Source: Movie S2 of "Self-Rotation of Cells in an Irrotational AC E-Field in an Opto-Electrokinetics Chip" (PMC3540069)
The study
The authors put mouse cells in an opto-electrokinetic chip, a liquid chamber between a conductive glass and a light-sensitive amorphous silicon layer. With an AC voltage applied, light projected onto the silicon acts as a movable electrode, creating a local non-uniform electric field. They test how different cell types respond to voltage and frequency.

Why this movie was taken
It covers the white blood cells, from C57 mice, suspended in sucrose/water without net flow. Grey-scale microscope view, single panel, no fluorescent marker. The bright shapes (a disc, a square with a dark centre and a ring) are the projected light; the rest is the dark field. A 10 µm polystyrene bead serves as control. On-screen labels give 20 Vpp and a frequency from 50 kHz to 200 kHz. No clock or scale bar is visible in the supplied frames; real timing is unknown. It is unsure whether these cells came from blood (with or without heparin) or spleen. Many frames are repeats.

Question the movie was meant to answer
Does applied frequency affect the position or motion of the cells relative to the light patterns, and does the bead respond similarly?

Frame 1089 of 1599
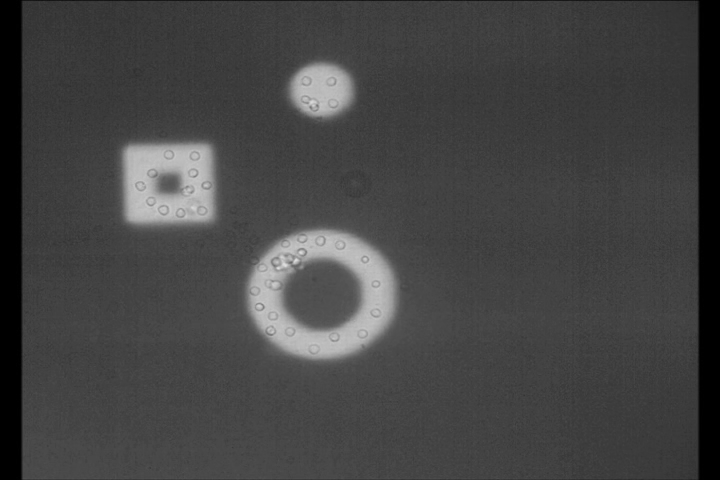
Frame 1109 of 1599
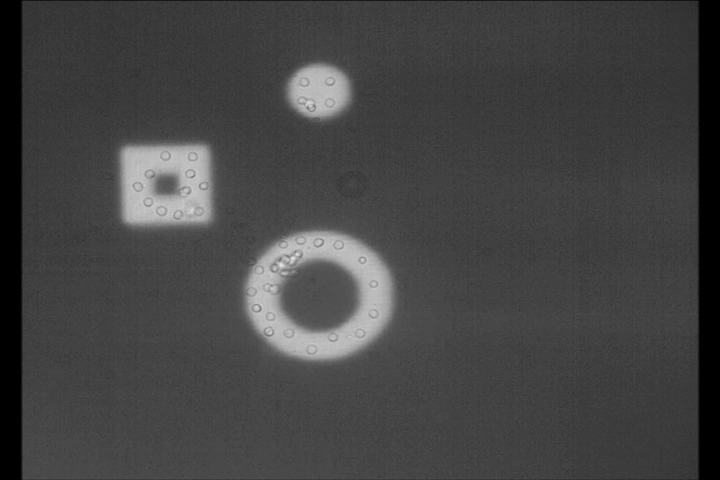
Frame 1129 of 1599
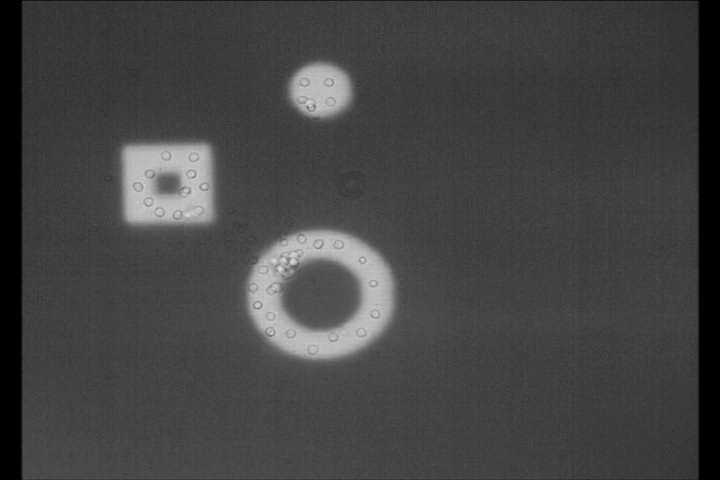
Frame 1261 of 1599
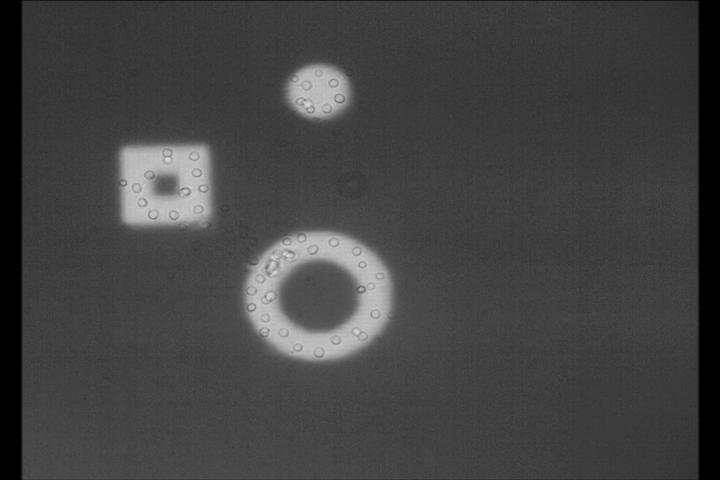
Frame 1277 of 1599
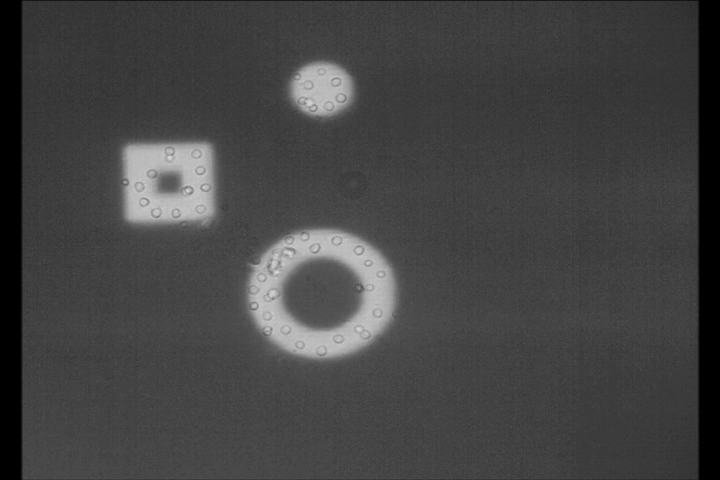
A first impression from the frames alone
In stacked pairs the bright member usually sits inward of its dark-rimmed partner, whichever side of the pattern the pair is on. In the sheets the bright, probably raised member lies toward the square's dark centre in the pairs near three borders (e.g. 1232-1597, 1414-1469, 1505-1597). It lies toward the ring's hole in several ring pairs. Because the offset direction changes around the pattern, a fixed oblique illumination or simple lens perspective does not explain it. If field lines fan outward from the lit electrode, an upper cell in a dipole stack would be expected to lean outward instead. Possibilities (inference): the field maximum at the upper cell's height lies nearer the pattern's middle; repulsion pushes floor cells outward; or the bright cell is not the upper one. A lensing artefact of a single cell is possible, but several bright members later separate from their partners. The notes report stacking but no directional rule.

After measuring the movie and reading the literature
Late cells ride over earlier ones, usually inward
In one movie, six late-arriving cells that ran over a cell already sitting on a light patch came to lie on its inner side, but across all automatically tracked pairs the inward lean (7 of 12) is no stronger than the limited space at the border would give.

The first reader proposed that in overlapping pairs the bright cell usually lies inward of its dark-rimmed partner. The pattern is visible, but the unselected count does not establish a rule. Of 12 automatically tracked isolated pairs, 7 point inward (mean cosine 0.37). Against random directions with no border limit p is 0.04-0.07; once the bright cell must stay 6 px inside the light, p is 0.22. Two pairs were tangential, one neutral, two outward. On the disc, a bright cell stacked on another left outward and faded toward the dark. A set partly picked by eye looks stronger, 13/17, which selection may explain. Long-lived pairs do lean inward, 4 of 5, so the lean is real for particular pairs.

What the movie shows better is how pairs form. In six overlap arrivals followed frame by frame, around the square and the ring, a cell comes from the border side, overlaps a resident and a bright member appears on the inward side. These events were chosen because pairs formed, so 6 of 6 is not a rate, and one other newcomer displaced the resident without riding over it. Residents shifted outward by about 2-3 px in two measured events. One bright member later separated and became an ordinary dark ring, so it is a cell; that brightness means height is an inference.

Arrival from outside plus little room at the border is the simplest account, and the border-limited count agrees with it. Something may also hold the cell: two bright cells returned inward after fully overlapping their partners. The cause is untested. A simple field model puts a dipole chain leaning outward, against most pairs, but its field-only version also fails for most (at most 7/16). It has no flow, image dipoles or measured photoconductor profile. Z-stacks, flow tracers, and cells delivered from inside the ring hole would decide; arrival order predicts a reversed lean there.

The other movie has a saturated spot and cannot test any of this. The paper's Figure 4B shows the arrangement without comment; text, Figures 3 and 5 and Figure S1 do not address it. Closest in print is the tumbling of pearl chains, where a trailing bead passes over the leading one. What remains is a small, selected set of ride-overs by white blood cells on light patterns, in one movie.

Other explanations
1) Field maximum at the raised cell's height lies further in. For: in my simple model it moves inward by 0-4 px, in most settings 2-4; PMC3649436 simulates lateral field peaks that change with height. Against: field-only placement got at most 7/16 directions, mean cosine -0.24 to 0.19. Missing test: z-stack and full 3D photoconductor field. Probability 0.17.
2) Simple dipole chain leaning outward along fanning field lines. Came out against the data: chain-only mean cosine -0.71 to -0.83; the model omits image dipoles, flow and gravity, so only that simple form is disfavoured. The disc cell leaving outward is one event on its side. Probability 0.05.
3) Inward electrothermal or electro-osmotic flow. Authors invoke electrothermal rolls; PMC3988152 describes edge-to-centre flow. Untested; no tracers. Probability 0.12.
4) Lens spot of one cell or fixed oblique light. Against: separate arrival and separation of the bright member, no common screen direction. Probability 0.03.
5) No directional rule: a few long pairs plus selection by eye. Supported by the 12-pair test (p 0.04-0.22). Probability 0.08 as complete explanation; overlaps with the favoured account.

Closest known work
PMC6187656 (opened) is nearest: two-particle pearl chains carried over electrodes by flow tumble, the trailing particle becoming the leading one, with a tilt that depends on distance from the electrode edge. Same: trailing particle passes over the leading one; edge-dependent tilt. Differs: beads, imposed flow, metal electrodes, 20 MHz, already joined. Left as new: 6 selected ride-over events with white blood cells on light patterns without net flow, and an unproven inward resting side.
PMC3649436 (opened in part): height-dependent field of a light pattern; no cell pairs.
PMC3988152 (opened in part): cells chain at electrode edges; electrothermal flow proposed for rotation; no pair direction in the passages read.
PMC4094478 (opened in part): modelled dipole chains; no vertical stacking in the passages read.
PMC6190311 (abstract only): particles in a plane perpendicular to the field stay in plane.

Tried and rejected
Raw-intensity detection gave many false spots; replaced by background-subtracted detection. All-pair tracks in the 500-1000 chain share cells and include false pairs; not counted as independent. Free-tilt energy minimisation laid the second cell on the floor in nearly every case (tilt about 80 degrees), so it was unusable. Band-midline rule fits worse (10/17). The p of about 5e-5 for seven late pairs in my first version is withdrawn as evidence because those pairs were chosen by eye; six automatic late pairs give 4/6 and no significance. Ring clump excluded from tracking.

